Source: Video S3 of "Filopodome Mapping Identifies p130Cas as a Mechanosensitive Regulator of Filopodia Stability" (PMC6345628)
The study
The authors image 80 tagged proteins linked to cell adhesion and migration in cultured human cells, to map where each one lies in filopodia (thin, actin-rich finger-like protrusions). They then study some of these proteins in living cells.

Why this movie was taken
It is the live-cell follow-up to the fixed-cell mapping for one protein, BCAR1 (p130Cas). U2OS osteosarcoma cells transiently express three fluorescent proteins: Lifeact-mTurquoise2 (F-actin, magenta), BCAR1-eGFP (green) and MYO10-mScarlet (myosin-X, red; expressed to induce filopodia and mark their tips). No drug or knockdown is described for this movie. Cells were plated on fibronectin for 2 h, then imaged at 37°C on an Airyscan confocal microscope. Left panel: merge of the three channels. Right panel: BCAR1 alone, in grey, same field. The printed clock runs from 20 s to 360 s over 35 frames, so about 10 s per frame (worked out from the clock). Scale bar 10 µm.

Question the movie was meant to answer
Where is BCAR1 in the cell and its filopodia over time, and does its distribution depend on how individual filopodia behave?

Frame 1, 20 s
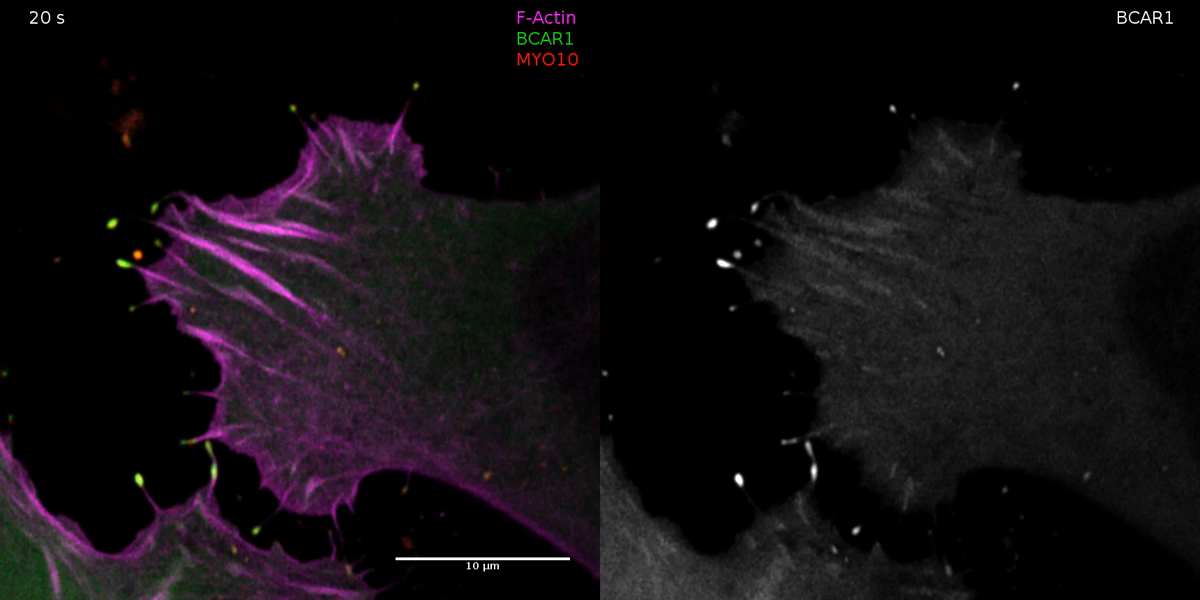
Two U2OS cells are spread on fibronectin, gripping it through integrins and pulling on it with actin bundles. Filopodia extend from their edges as parallel actin bundles with the growing ends outward. MYO10 is known to walk toward those ends, so it collects at tips, where it can bind and activate integrins. BCAR1 is an adhesion scaffold without a motor: in focal adhesions it docks with partners such as FAK, and Src phosphorylates it, partly in response to stretch. The movie asks whether BCAR1 stays at filopodium tips and whether its level follows what each filopodium does.

At this moment BCAR1 is already concentrated at many tips, largely overlapping MYO10 and far brighter than the diffuse pool in the cell body. Faint BCAR1 streaks lie along the outer parts of thick actin bundles behind the edge, probably focal adhesions, so the tips are the stronger site here. The tips are not equivalent: several are rich in BCAR1, while a round spot just off the left edge carries relatively more MYO10, which suggests that BCAR1 is not simply loaded in proportion to the motor. Some tip spots show no clear actin shaft, perhaps because it is thin or out of focus. One frame cannot say which filopodia are growing, stable or retracting.

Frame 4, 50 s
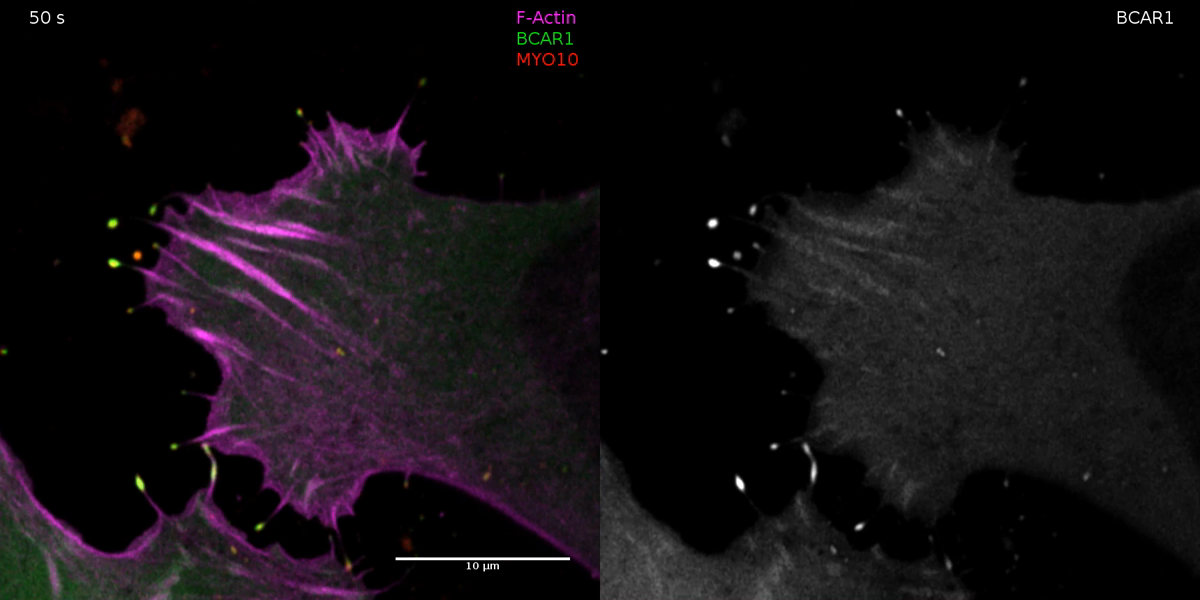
The cell is remodelling its edge while holding most of its filopodia in place. BCAR1 persists at the stationary tips, including the brightest ones at the left edge and on the neighbouring cell, so it is a lasting resident there; whether individual molecules exchange cannot be seen. Two other BCAR1-bright tips move outward by roughly half a micrometre, one at the left edge and one on the lower-left edge, and keep their signal. BCAR1 therefore does not simply leave when a tip moves.

At the upper protrusion, the fairly smooth actin edge becomes spiky, probably as lamellipodial actin withdraws between bundles and new bundles form. These short spikes carry little BCAR1. The two longer filopodia there shift, and at the right-hand tip BCAR1 and MYO10 fade together by about half, so the tip has more likely lifted out of the focal plane than shed BCAR1. The MYO10-rich spot holds moderate BCAR1, far less than the bright tips beside it although its MYO10 is at least as strong, supporting recruitment that is not set by MYO10 amount alone.

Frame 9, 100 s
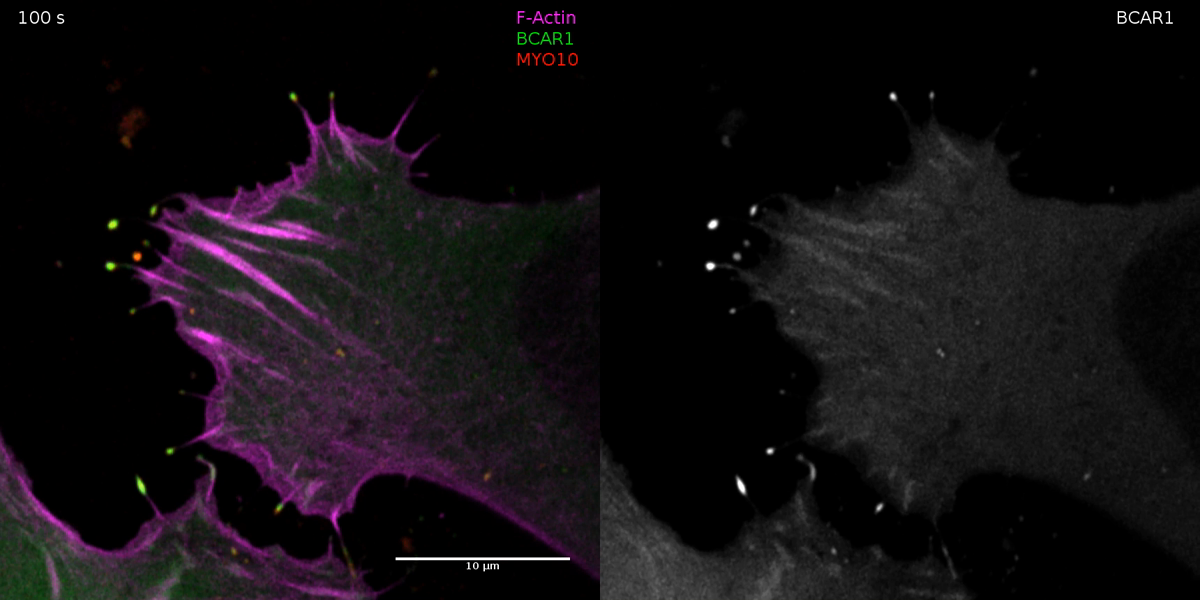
The cell is converting part of its upper edge into longer filopodia, and BCAR1 gathers at the tips as they lengthen. Two of them advance by roughly 1 µm in 50 s: one BCAR1 spot brightens as it goes, and a neighbouring spike that had little BCAR1 gains a clear spot. Actin polymerisation at the tips probably drives the growth, with BCAR1 joining as adhesions form. The right-hand filopodium also advances by nearly 1 µm while dim, but its MYO10 and shaft actin are equally dim, so it probably grows above the focal plane and says little about BCAR1 level.

Below, a tip withdraws toward the main cell's lower edge by about 1.5 µm from around 70 s, keeping BCAR1 but stretched and slightly fainter. A curved protrusion from the neighbour also loses much BCAR1, more than half at its base, perhaps through adhesion loss or a focus shift.

At the left edge, a thin actin sheet spreads and then recedes, leaving spikes, while the bright BCAR1 tips largely hold their places, consistent with firm anchorage.

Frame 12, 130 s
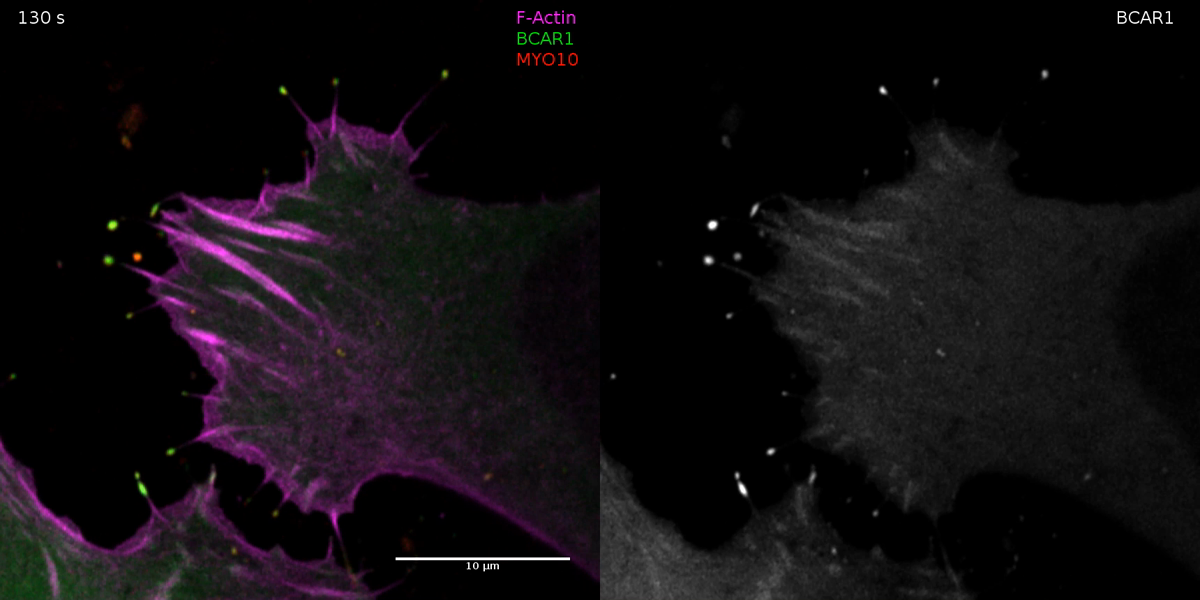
The main cell is still building filopodia along its upper edge. The three long ones at the upper protrusion each advance roughly 0.6-0.8 µm in 30 s. At the right-hand tip BCAR1, MYO10 and actin recover together, as expected if the tip settles back into the focal plane; recruitment of BCAR1 cannot be told from that return. Further left, two oblique actin ridges meet at a point and merge into one spike by 130 s, capped by faint BCAR1. This resembles bundle convergence, one proposed route to filopodia.

At the tip that had withdrawn below the main cell, BCAR1 and MYO10 both fall by about half between 100 and 110 s, some BCAR1 spreading briefly along the shaft, and a small, nearly stationary spot remains; its tip complex has probably partly dispersed. The neighbour's curved protrusion curls into a loop at 110 s. By 120 s the loop has opened into a shortened stump that retains BCAR1 and a separate filopodium carrying BCAR1 at its tip, which is barely in view at 130 s. Next to it, a bright tip holds its place while a smaller BCAR1 spot appears just beyond it, possibly where the filopodium has extended past an established adhesion.

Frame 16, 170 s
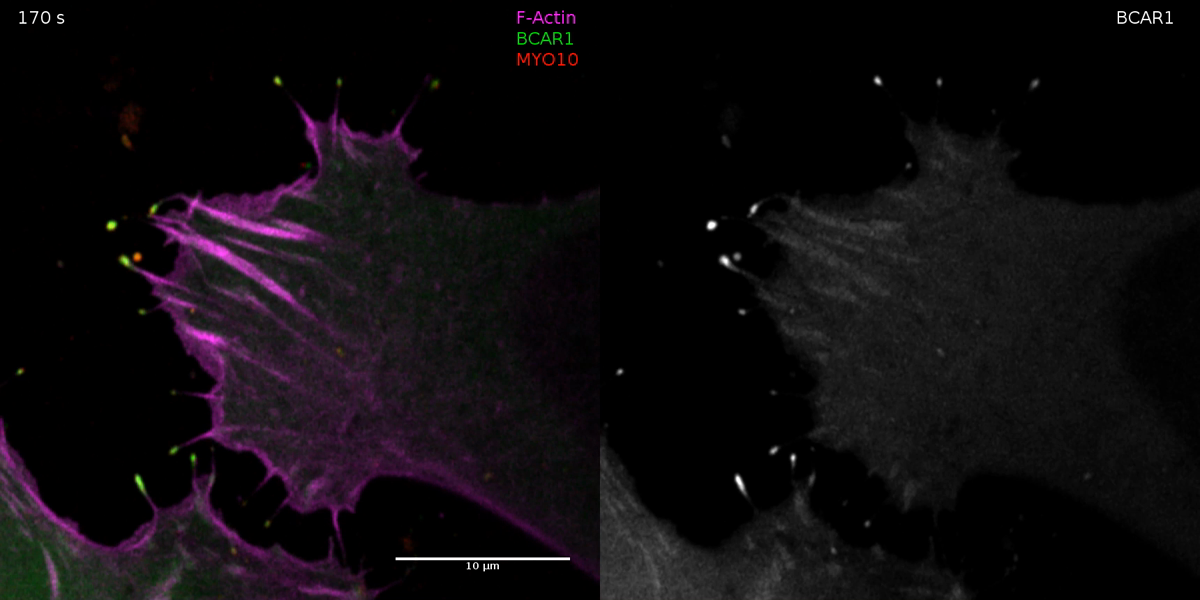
The cell now pulls back some filopodia that had been stable, and BCAR1 goes with them. The lower of the two bright left-edge tips holds until about 150 s, dimming briefly, then withdraws almost 1 µm by 170 s. Its BCAR1 brightens again and stretches toward the actin shaft, so bright BCAR1 there did not guarantee the firm anchorage I inferred. Probably its grip yielded to actin-based pulling. The brightest tip above and the MYO10-rich spot stay put.

On the neighbour, the filopodium that sprang from the curled protrusion grows about 1 µm between 140 and 160 s with BCAR1 already at its tip, while the adjacent spike loses BCAR1. MYO10 briefly trails this fast tip, possibly because the channels are recorded in sequence. The double BCAR1 spot nearby fuses into one streak, which could be tip retraction onto the older adhesion.

At the upper protrusion, the left filopodium advances while the right one shortens and fades in all three markers. Nearby, the merged spike swings about 2 µm sideways toward the protrusion as an actin sheet spreads over its base, so it is being carried along the edge and laid down against it; its tip keeps faint BCAR1.

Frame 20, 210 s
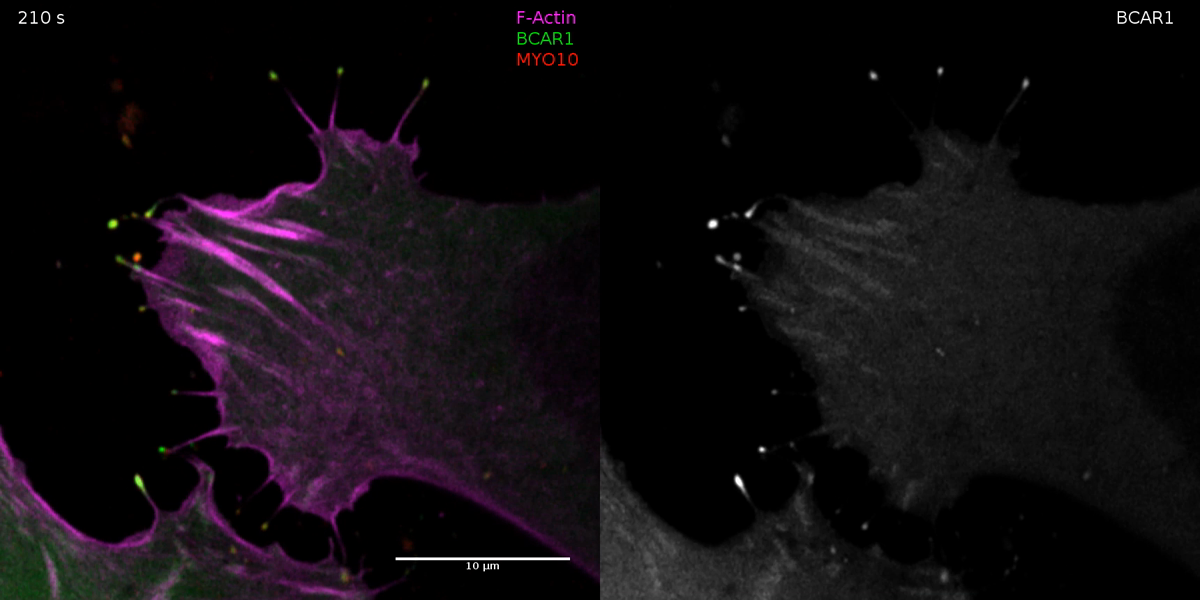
The cell re-extends a filopodium it had been withdrawing, and BCAR1 divides between the moving tip and the site left behind. The lower left-edge tip keeps moving inward until about 190 s with bright BCAR1. Its signal then splits: one spot advances roughly 0.6 µm by 210 s while another stays near the turning point, both dimmer. Probably the stationary pool marks an adhesion and the shaft regrew past it, though two overlapping filopodia would look similar.

The neighbour's recently grown filopodium bends over and sweeps toward the main cell's lower-left filopodium, covering nearly 1 µm in each of the last two 10 s steps and carrying bright BCAR1 at its tip, with MYO10 trailing slightly along the same path. By 210 s it reaches the end of the main cell's shaft. The main cell's own tip there fades in BCAR1, MYO10 and actin from 180 s and is barely visible by 200 s, so it has probably left the focal plane.

The upper protrusion's edge recedes while its left and middle tips advance slightly, so their shafts lengthen from both ends; the right tip recovers BCAR1 together with its MYO10 and actin. Nearby, the merged spike's spot disappears, and the sheet's edge gathers into a dense actin band, perhaps by ruffling or contraction. The brightest left-edge tip remains anchored.

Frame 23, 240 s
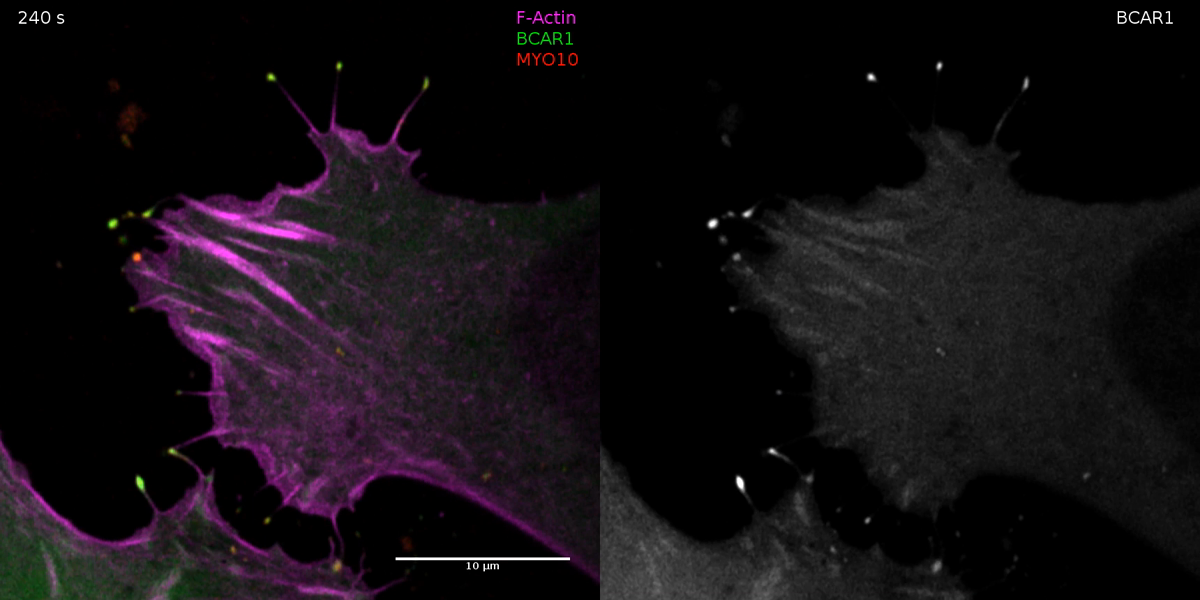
Filopodia from the two cells now cross, and the BCAR1-rich site there belongs to the neighbour. Its tip recoils by about 0.5 µm and settles against the end of the main cell's lower-left shaft by 220 s, then holds until 240 s with BCAR1 and MYO10 at the tip and BCAR1 spreading along its curved shaft. The main cell's own tip is only a faint spot just beyond. The two may share a grip on fibronectin, touch each other or merely overlap.

At the left edge, an actin sheet spreads by up to 1 µm to the MYO10-rich spot, probably through branched actin growth, and covers the BCAR1 that was left behind there, which fades. The tip that had re-extended does not stay: it swings about 1 µm sideways, toward the brightest tip, and BCAR1 and MYO10 both dim, probably because a filopodium without a firm grip lifts slightly as it pivots. The brightest tip stays anchored.

The three upper filopodia nearly stop and keep their BCAR1, so ongoing elongation is not needed to retain it.

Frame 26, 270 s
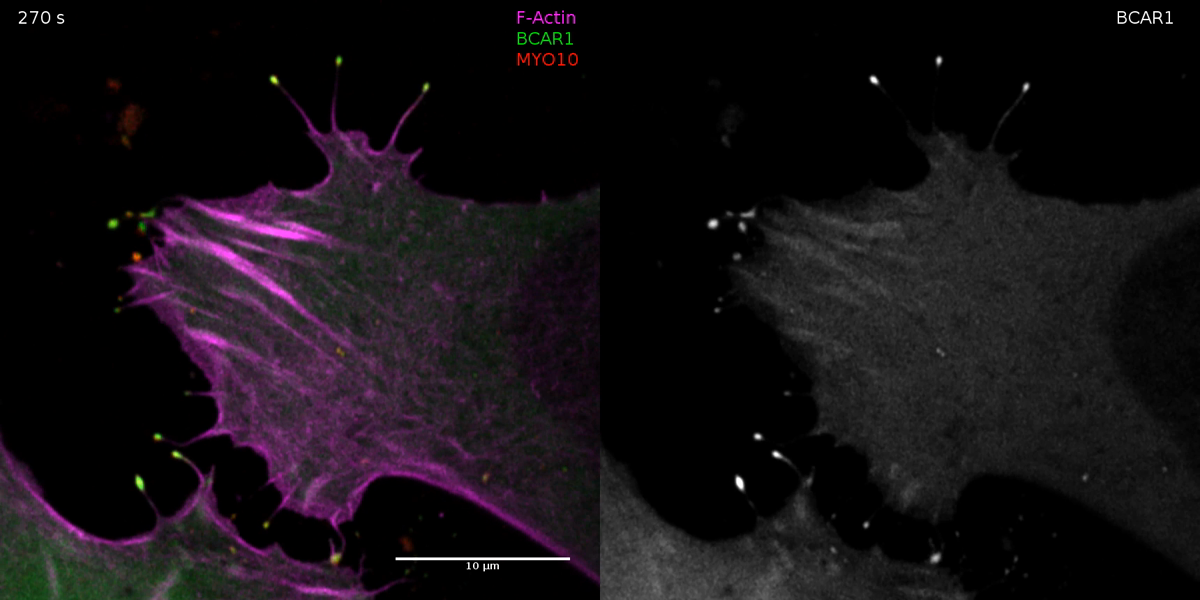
The main cell's lower-left filopodium reappears past the neighbour's tip, so that meeting was either overlap or a reversible contact. Its end lies about 1 µm beyond the junction by 250 s, faint in BCAR1, MYO10 and actin alike, and all three strengthen through 270 s while it barely moves. It has probably returned to the focal plane, so this does not show BCAR1 being recruited after an advance. The neighbour's tip stays nearby and keeps its own BCAR1.

At the left edge, the filopodium that had begun to swing keeps pivoting: its BCAR1 tip travels another 1.4 µm past the MYO10-rich spot toward the cell margin and brightens, and thin actin strands now tie it to a root inside the cell. The actin sheet there withdraws and leaves thin spikes, so that spread was brief. Just below, a filopodium lengthens by almost 1 µm with only modest tip BCAR1. Below the cell, a curved filopodium shortens slowly while BCAR1 at its tip brightens. The brightest tip remains anchored.

The upper filopodia move only slightly, the outer two inward and the middle one outward, and all retain BCAR1.

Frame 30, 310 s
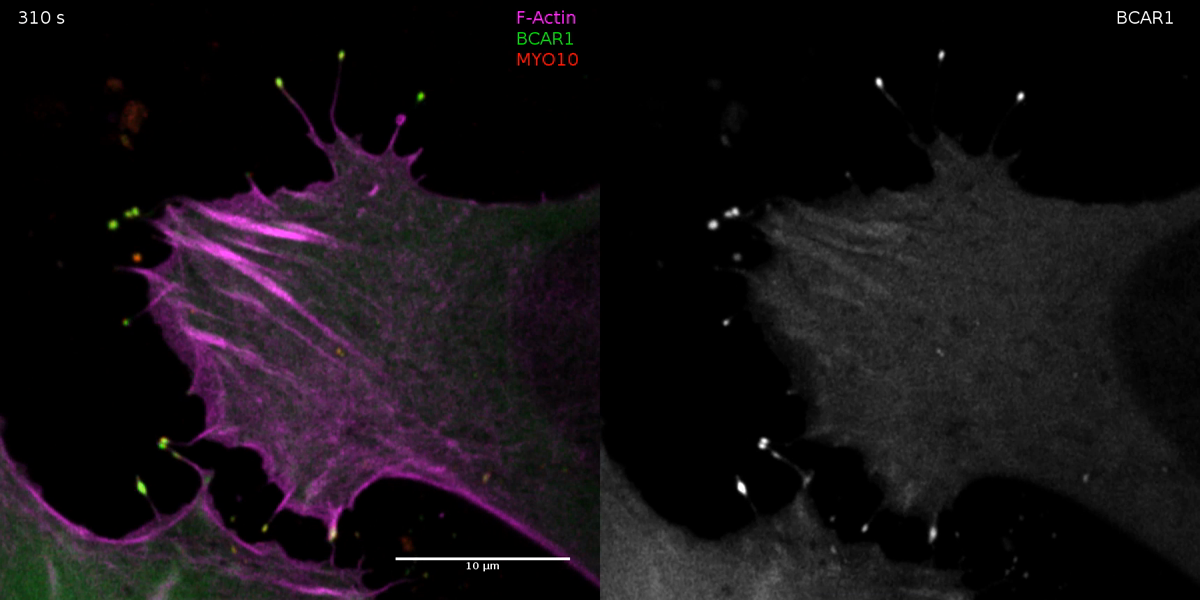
The main cell folds or draws several filopodia back to its margin, and they handle BCAR1 differently. At the left edge, the pivoting filopodium completes its swing: its tip travels about 1.5 µm more, lands on the margin by 290 s with bright BCAR1, and fades by 300 s, suggesting that the tip complex disperses on return. Beside it, a curved filopodium's BCAR1 tip instead advances almost 1 µm by 290 s, joins a smaller spot next to the brightest tip and stays there, brightening. Below the cell, the curved filopodium shortens by over 1 µm by 290 s and straightens, probably under tension; BCAR1 and MYO10 both brighten strongly at its tip, then BCAR1 smears along the shaft.

At the upper protrusion, the right filopodium's actin abruptly collapses into a knob by 310 s, nearly 2 µm behind a still-bright spot of BCAR1 and MYO10. The shaft may have detached from a tip left behind, or it snapped back between sequentially recorded channels.

The neighbour's tip re-extends about 1 µm after 290 s to rejoin the main cell's lower-left tip, leaving BCAR1 along its path. Between these sites, a spreading actin sheet engulfs a short, BCAR1-poor filopodium. The brightest left-edge tip remains anchored.

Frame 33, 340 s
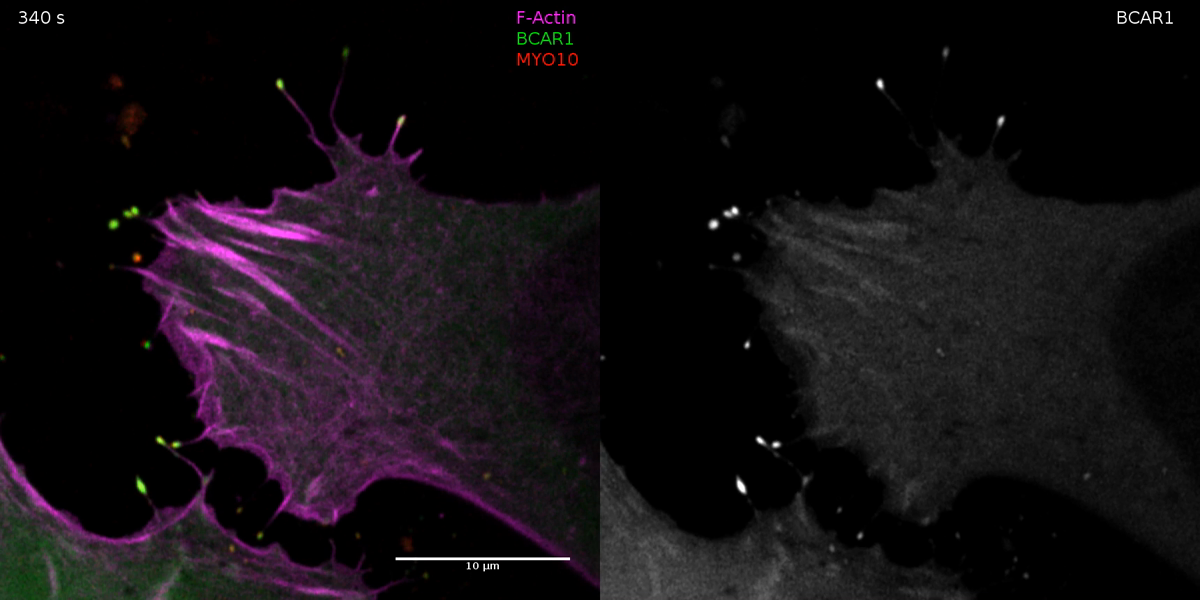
The main cell keeps losing filopodia, and BCAR1 follows some tips while being lost from others. At the upper protrusion, BCAR1 and MYO10 both rejoin the right filopodium's actin at the withdrawn tip by 320 s, with nothing bright left at the old position. This favours a sudden snap-back between channel recordings at 310 s and argues against my alternative of a tip left behind. Its grip probably failed under tension, yet BCAR1 remains bright. The middle filopodium stays extended while its BCAR1, MYO10 and shaft actin dim in parallel, so it has more likely tilted out of the focal plane than lost BCAR1.

At the left edge, the previously lengthened filopodium swings sideways about its root: its tip travels nearly 2 µm toward the margin while its length barely changes, and its BCAR1 brightens more than its MYO10. In other cells, filopodia that move laterally along the edge are absorbed into the cell body (PMC2910478). Below the cell, the smeared filopodium merges into the margin and its BCAR1 largely disperses.

The main cell's lower-left tip backs away from the neighbour's by 320 s; each keeps a separate BCAR1 spot, though the neighbour's shaft still crosses beside it. The brightest left-edge tip remains anchored.

